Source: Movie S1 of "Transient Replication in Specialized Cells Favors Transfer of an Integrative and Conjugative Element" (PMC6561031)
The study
The authors use time-lapse epifluorescence microscopy to follow ICEclc, a mobile DNA element normally integrated in the chromosome, in single bacteria. Only a subset of cells, called transfer-competent, can act as donors.

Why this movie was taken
Donors (strain 5224) and ICE-free recipients (strain 5248) were mixed 1:2 by volume on an agarose disk with 0.1 mM 3-chlorobenzoate, at 22°C. The donor ICE lacks the regulatory gene mfsR, which gives more transfer-competent cells, and carries a lacO array. Both strains make LacI-CFP (cyan), which forms a spot where it binds lacO. The recipient has a promoterless echerry 'trap': eCherry (magenta) is made if the ICE integrates there. The trap captures only about 20% of integrations. Single panel, CFP and eCherry overlaid, full microscope view. Time steps 30 min; no clock or scale bar in the frames shown. The first and last usable frames are annotated stills with white boxes a, b and c marking areas chosen by the authors.

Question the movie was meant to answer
How do the cyan and magenta signals behave over time in individual cells of the mixture?

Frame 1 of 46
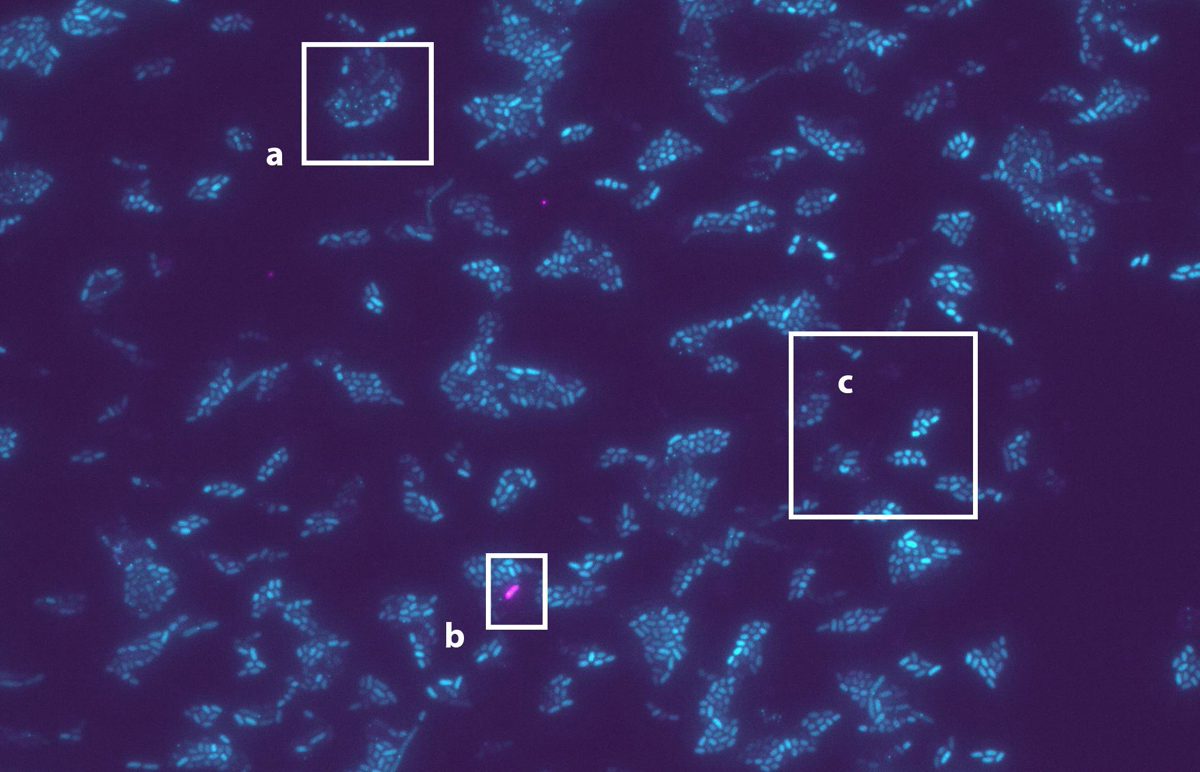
Two *Pseudomonas putida* populations lie side by side, and the experiment asks which donors pass ICEclc on and which recipients keep it. Normally the element sits in the chromosome, copied with it. From other work, a transfer-competent donor excises it as a circle, can replicate it, and passes it by conjugation, probably as one strand through a type IV secretion system, into a neighbour where it integrates. MfsR represses its own operon; losing it releases the activator TciR, so many more donors enter this state (PMC4063739). LacI-CFP gathers on lacO, so a focus marks ICE DNA and extra foci suggest extra copies. eCherry needs integration at the trap, probably because the ICE brings a promoter, so a recipient without eCherry may still carry the element.

Because this is an annotated still, it need not be the starting state. The cells already form microcolonies, many touching, so contact for transfer exists. Cells in area a and several other clusters hold bright LacI-CFP foci, marking them as likely donors; elsewhere CFP is mostly diffuse, as expected of recipients, although faint foci could be missed. Diffuse CFP also varies between cells, probably through differing LacI-CFP levels. One cell in b makes strong eCherry, so it probably acquired and integrated the ICE before this image. It lies beside a CFP-bright cluster and a dim cell with a LacI-CFP focus; the transfer itself was not seen.

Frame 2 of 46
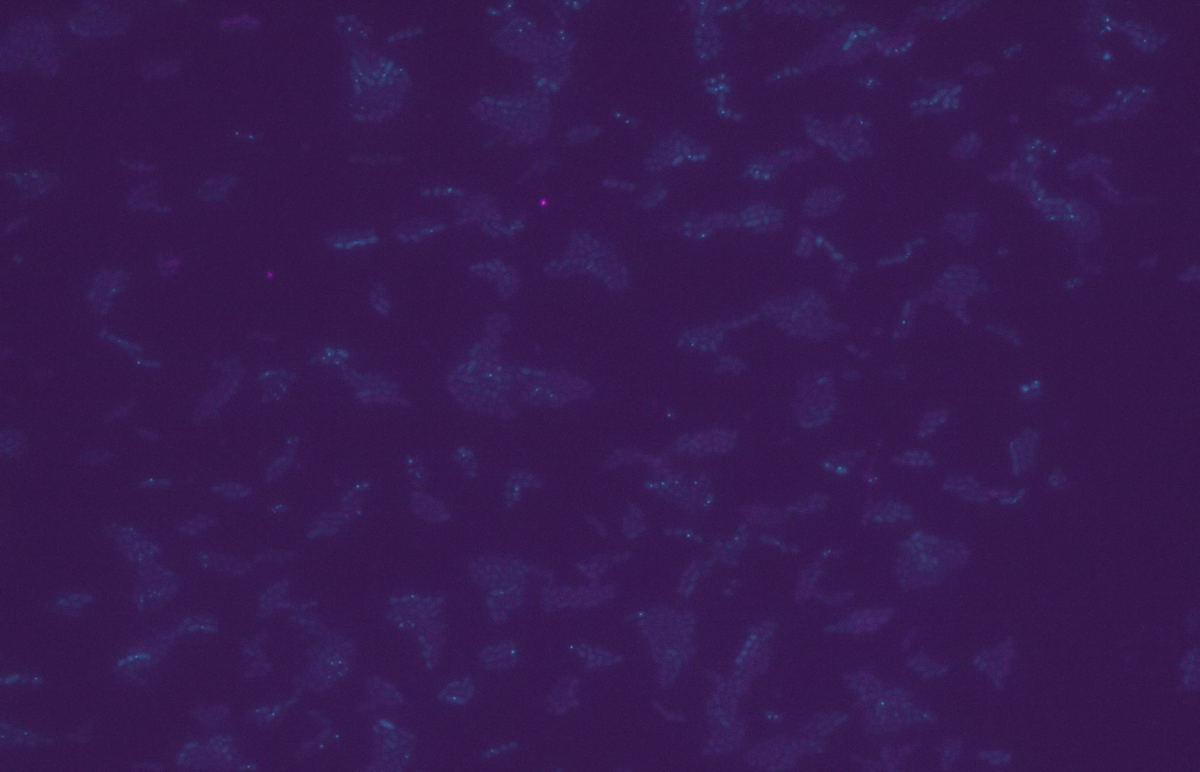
Donors and ICE-free recipients lie side by side, and no recipient shows clear eCherry yet; two isolated eCherry specks lie outside the colonies. Focused LacI-CFP marks the likely donors, which sit in small chains and along the margins of dim, largely focus-free microcolonies, probably of recipients. Weak diffuse LacI-CFP makes the lacO-bound foci stand out. Two or more close foci appear in a few places, such as the upper right and area c. These could be extra ICE copies in one cell or single copies in neighbours, so transfer competence cannot be assigned.

The time course starts here: bacteria could not lose so much CFP, or the b cell its strong eCherry, within 30 min, so the annotated still must come from later. Most focus-free microcolonies already have nearly the outlines seen in the still, so recipients grow little more. They lack the chlorocatechol genes that ICEclc carries, and donors growing on 3-chlorobenzoate use these (PMC4063739). Area a differs: its lower part holds only about two focus-carrying cells here, against about ten in the still, so some donors do multiply. The stronger diffuse CFP in the still probably reflects LacI-CFP accumulating without dilution by division.

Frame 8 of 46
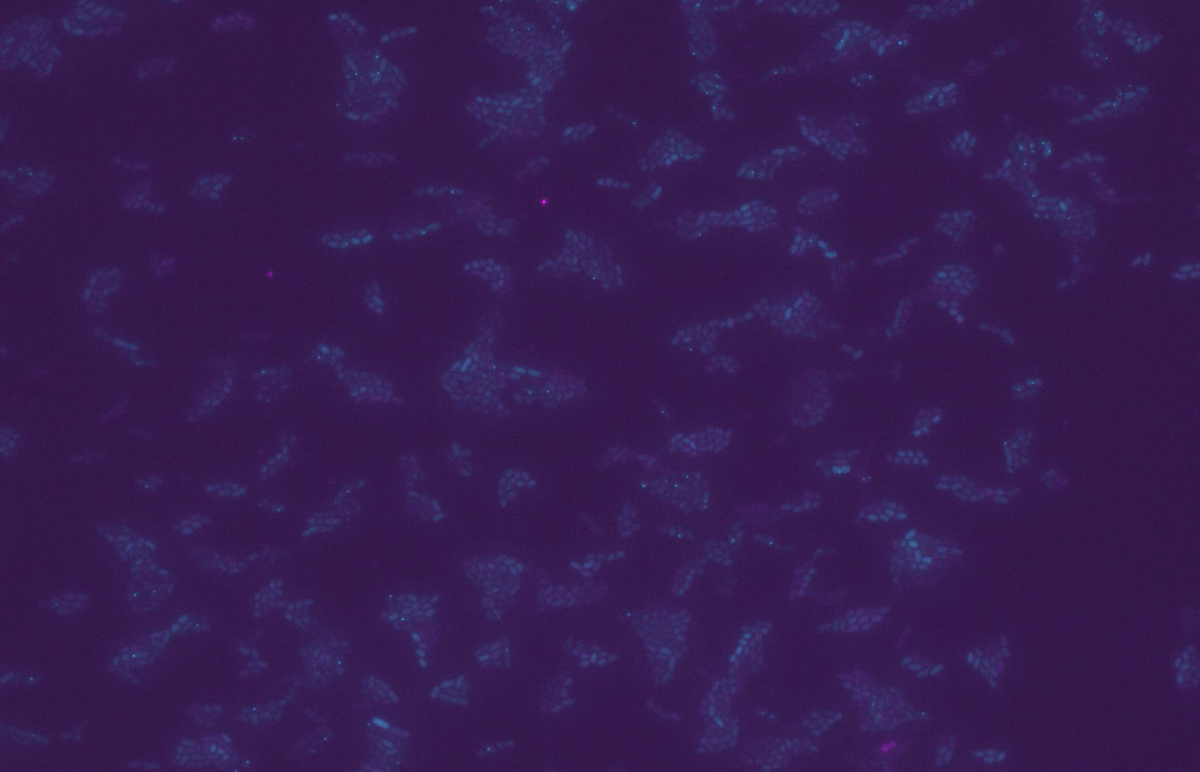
Most bacteria have nearly stopped multiplying but still make protein: over these 3 h, diffuse LacI-CFP in a typical colony rises by roughly 70% while most outlines hold. With little division to dilute it, a stable fluorescent protein would accumulate. The background between colonies barely changes, which supports this over display scaling. The rise is uneven, with some neighbouring cells much brighter, probably from differences in expression or remaining activity.

A few donors still divide. In area c one CFP-bright cell becomes two, and in the lower part of area a about two focus-carrying cells become three or four. Elsewhere some donor chains have lost distinct foci, although others, such as those in the upper-right colonies, keep them. Rising unbound LacI-CFP reduces contrast, and slight defocus could add to this, so fading foci do not show that donors lost ICE DNA. No population-wide wave of ICE multiplication is visible.

One eCherry-bright object appears near the lower-right colonies about an hour in and persists. It may be a recipient with the ICE at the trap, but its abrupt appearance also fits a cell or particle settling there, and no transfer was seen.

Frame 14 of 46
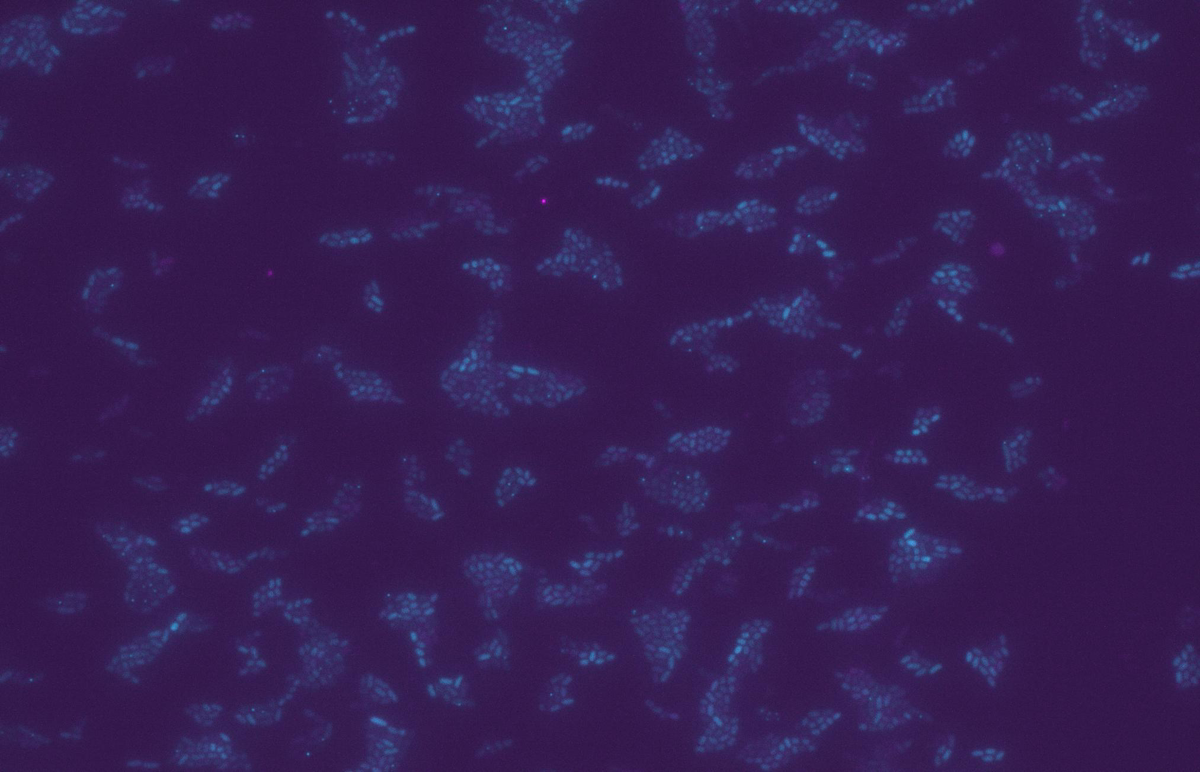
The two strains now behave differently: likely recipients make LacI-CFP in colonies that do not expand, while some donors keep dividing. Diffuse signal climbs steadily over these 3 h, and the same cells, such as those along the upper edge of the large central colony, stay brighter than their neighbours, so these probably differ persistently in LacI-CFP production or metabolic activity.

In the lower part of area a, focus-carrying cells rise from three or four to about eight and push that margin outward by about a cell width. The small donor group in c also gains cells. Each of these foci mostly marks a separate small cell, so this is donor division with ICE DNA inherited, not proof of extra copies within a cell. Foci also persist in the microcolony just right of centre. To the left of the large central colony, one bright focus-carrying cell vanishes within 30 min, probably by lysis, which is common in donors without *mfsR* (PMC4063739).

No recipient yet convincingly reports integration. The eCherry-bright object near the lower-right colonies fades away; stable eCherry should persist in a non-dividing cell, so it was more likely loosely settled material, although lysis or bleaching is possible. A blurred eCherry patch appears among the right-hand colonies at the end, probably out of focus.

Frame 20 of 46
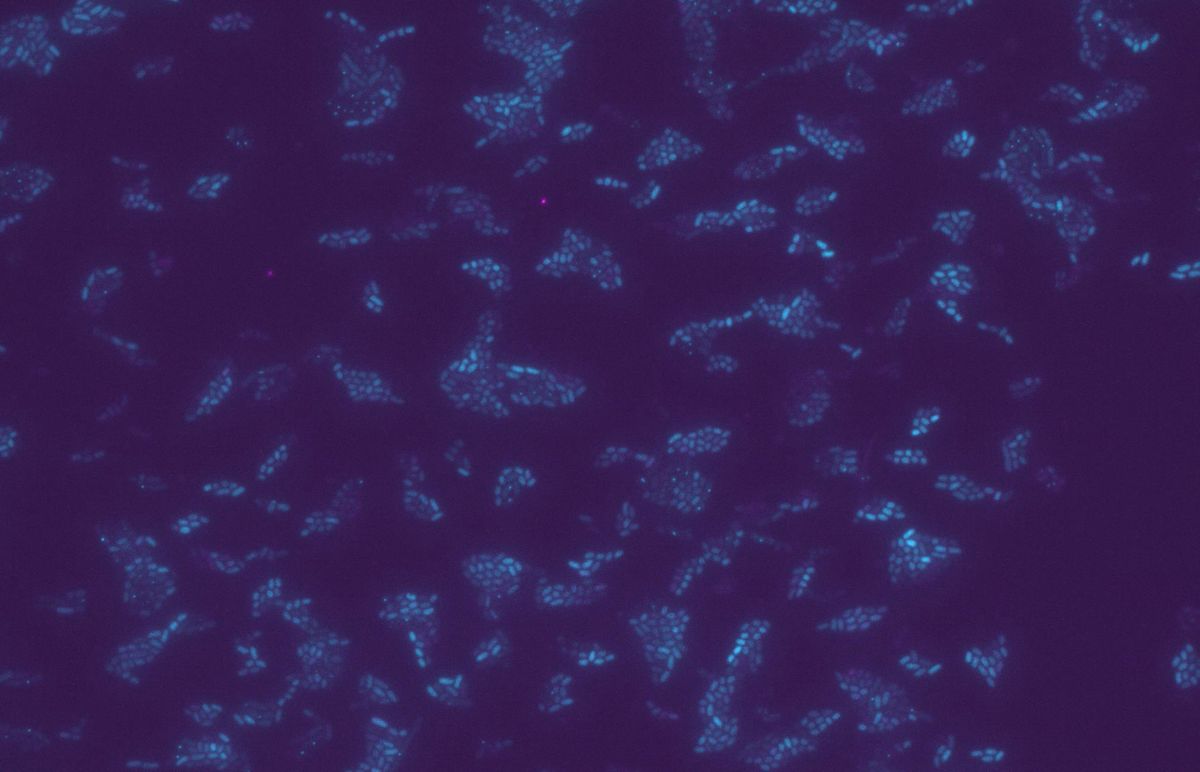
Beside a recipient in area b, a dim cell develops a clear LacI-CFP focus: it is faint at the start of these 3 h and bright by the end. Its lacO DNA makes it a likely donor, about a cell width from the recipient, a plain rod with even LacI-CFP and no focus. The pair are therefore placed for transfer, but nothing yet shows that it has happened.

Accumulation of LacI-CFP continues at about the same pace, and the cells that were already brightest stay ahead, as in the cluster at lower right. Most outlines hold, but in area a focus-carrying donors reach about ten and then level off. The donors right of centre still hold foci, with no clear rise in number. Their diffuse LacI-CFP stays lower than in the compact, focus-free cluster just above, probably recipients; lacO may bind part of it, but strain or cell differences could explain this too. Elsewhere foci fade or sharpen without pattern, more likely from focus and moving DNA than from loss or gain of ICE.

No recipient yet reports integration. The blurred eCherry patch among the right-hand colonies disappears within about an hour, so it was probably a drifting cell or debris. Two isolated eCherry specks persist outside any colony.

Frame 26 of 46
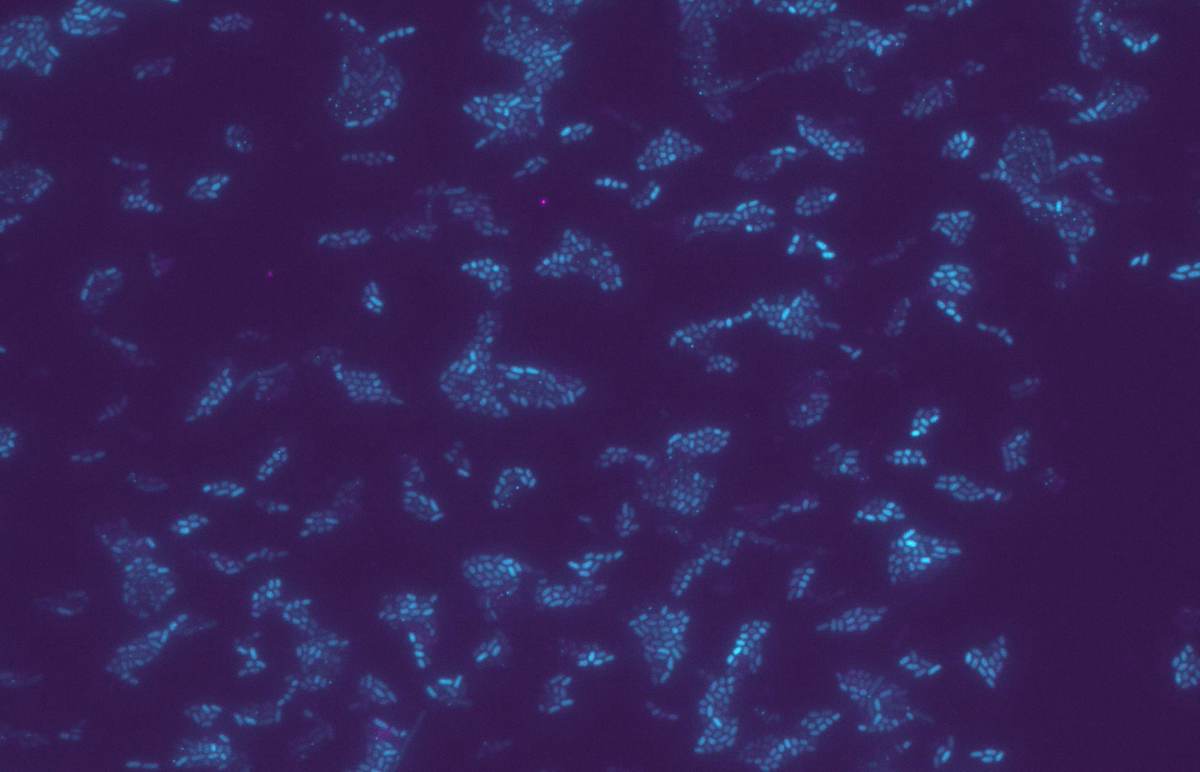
A likely recipient in area b now appears to hold ICE DNA. About 10 h in, a bright LacI-CFP focus appears at one pole of a rod that had only even, diffuse signal for hours, and it stays there to the end of this interval. Free LacI-CFP in the rod is ready to gather once lacO arrives as double-stranded DNA, so transfer just before this is the best reading. The dim focus-carrying cell touching that end is the probable donor, and it keeps a focus. DNA passing between them was not seen, and a donor pole overlying the rod cannot be fully excluded.

Diffuse LacI-CFP elsewhere rises almost as fast as before while most outlines hold. In the donor microcolony right of centre, foci are fainter by the end, best explained by focus, DNA depth and masking by unbound LacI-CFP. In area a, one long cell among the likely donors disappears within 30 min, probably by lysis.

Brief eCherry-bright clumps appear in three well-separated places, each gone within 30 min. Integration should build eCherry gradually in a fixed cell, so these are probably drifting cells or debris. At the end, a new eCherry patch lies in a colony at the lower edge, left of centre; only persistence would separate it from another drifter.

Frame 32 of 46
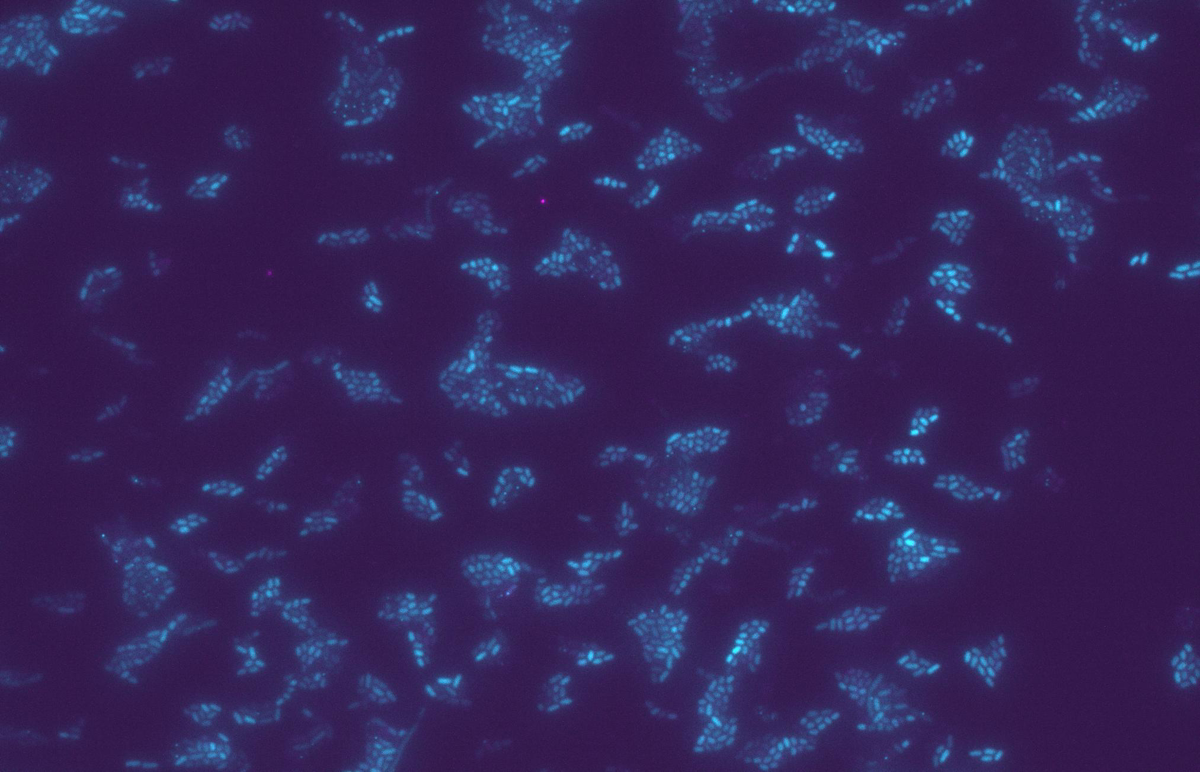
The recipient in area b begins to report integration. Its polar LacI-CFP focus has now persisted for about 5 h, and in the last frame faint eCherry spreads along the same rod. That order, ICE DNA first and trap expression later, is what transfer followed by integration should give. The delay includes conversion of the incoming DNA, the search for the trap site, recombination, and making and maturing eCherry. The signal is still weak, so it needs to grow in place to be convincing.

Most colonies keep their outlines, and diffuse LacI-CFP rises at nearly the same pace as in the previous 3 h; the cells that were already brightest, such as those at lower right, still lead. Some donors respond differently: in the upper central chain and in a lower-right colony, cells carrying a focus have become long. Other work found malformed cells and lysis in donors without *mfsR* (PMC4063739), which fits.

Several donor groups at upper left and along the upper edge show sharper foci again, while the focus in the small cluster left of the donor microcolony dims. Opposite changes in fixed cells point to focus and lacO DNA moving in depth. The eCherry patch in the lower-edge colony fades, so it was probably not an integration.

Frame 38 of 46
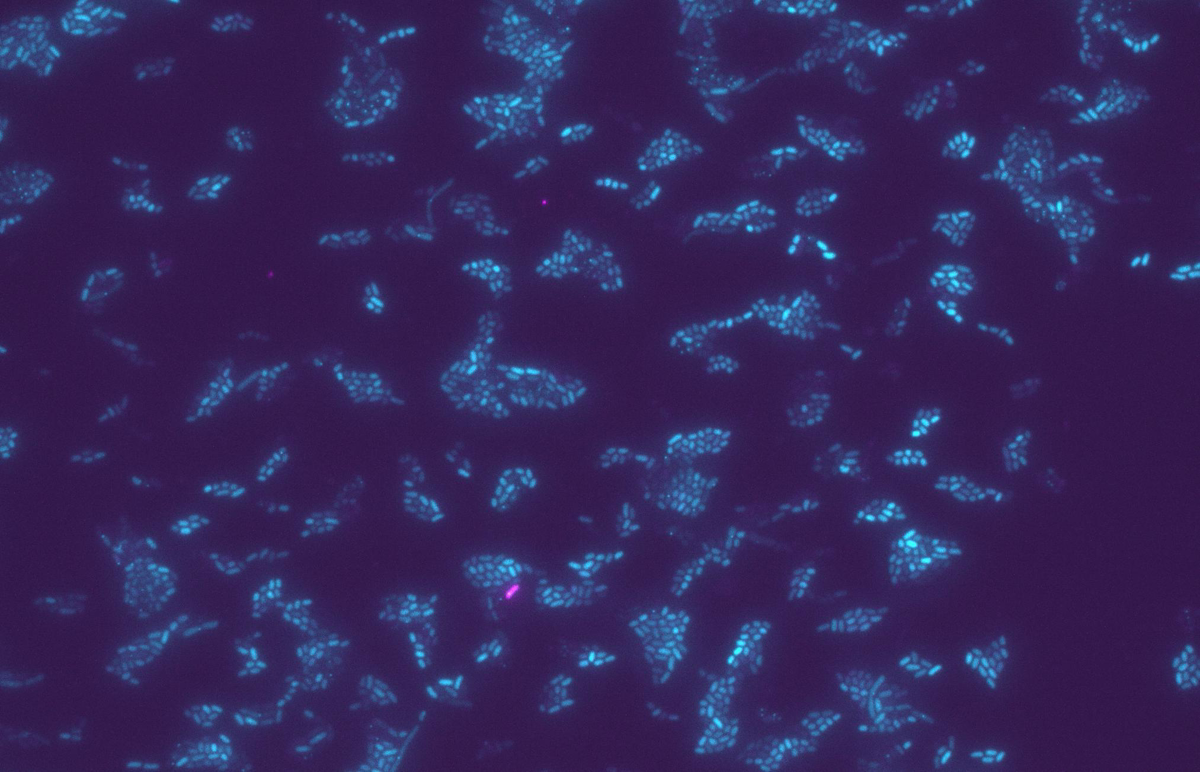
A recipient now convincingly reports that it has integrated ICEclc at the trap. In area b, below the compact colony just below and left of centre, the rod that gained a LacI-CFP focus 5 h before its first eCherry fills with eCherry over about 3 h, from a faint outline to an evenly bright cell. That steady rise in one place is what new synthesis should look like, unlike the drifters that came and went. This is the b cell of the opening still.

The LacI-CFP focus remains at the same pole as eCherry builds, as expected if the lacO-tagged element stays in the cell. The ICE probably brings an outward-facing promoter that drives the trap gene. The earlier focus therefore dates entry of ICE DNA to about 5 h before visible expression; integration falls somewhere between. The dim cell at that end still holds its own focus and is the probable donor, so a donor need not lose every copy when it transfers. The transfer itself was not resolved.

Colony outlines barely change, so the recipient makes this protein in an almost non-dividing neighbourhood. Long focus-carrying donors in the upper central chain and a lower-right colony gain LacI-CFP. Other donor foci show no consistent change.

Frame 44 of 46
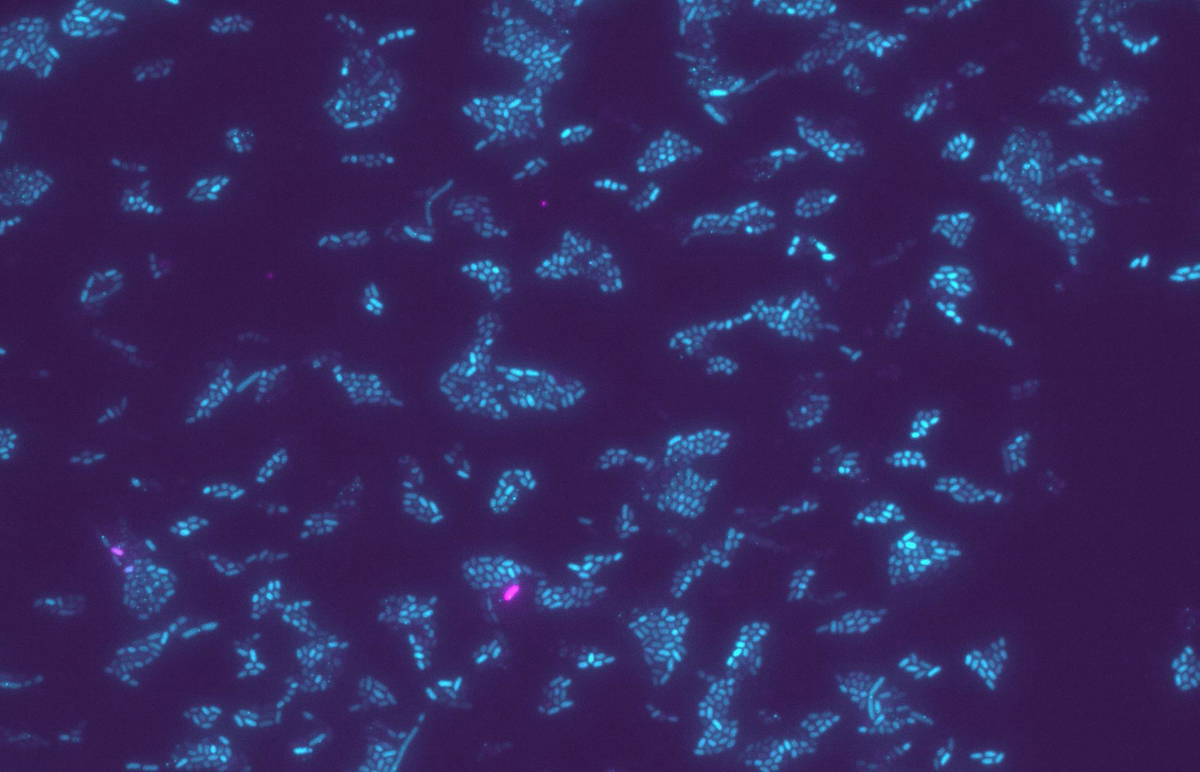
A second site now probably reports ICEclc integration, in two separate cells. At the upper edge of the lower-left colony, one rod's eCherry is barely visible 19 h in and distinct within about 1.5 h. A second rod, across a dim cell from it, begins about 1.5 h later. Both signals strengthen in place, as new synthesis should. The two rods were already separate hours before either made eCherry, so they are not freshly divided daughters, although shared earlier ancestry is possible. A dim cell with a polar LacI-CFP focus lies between them and other foci are close by, so donors are in contact, but which one transferred cannot be told. The second rod gained a bright LacI-CFP spot near one end before its eCherry, perhaps incoming ICE DNA.

The first reporting recipient keeps making eCherry and looks thicker and brighter, although glow exaggerates its size. The cells that gain LacI-CFP and lengthen, in the upper central chain and the lower-right colony, carry foci, so they are donors. Two other cells vanish within single 30 min steps, one in area a and one bright cell in the large upper colony, probably by lysis. From other work, donors without *mfsR* often become malformed and lyse (PMC4063739). Most colonies hold their outlines.

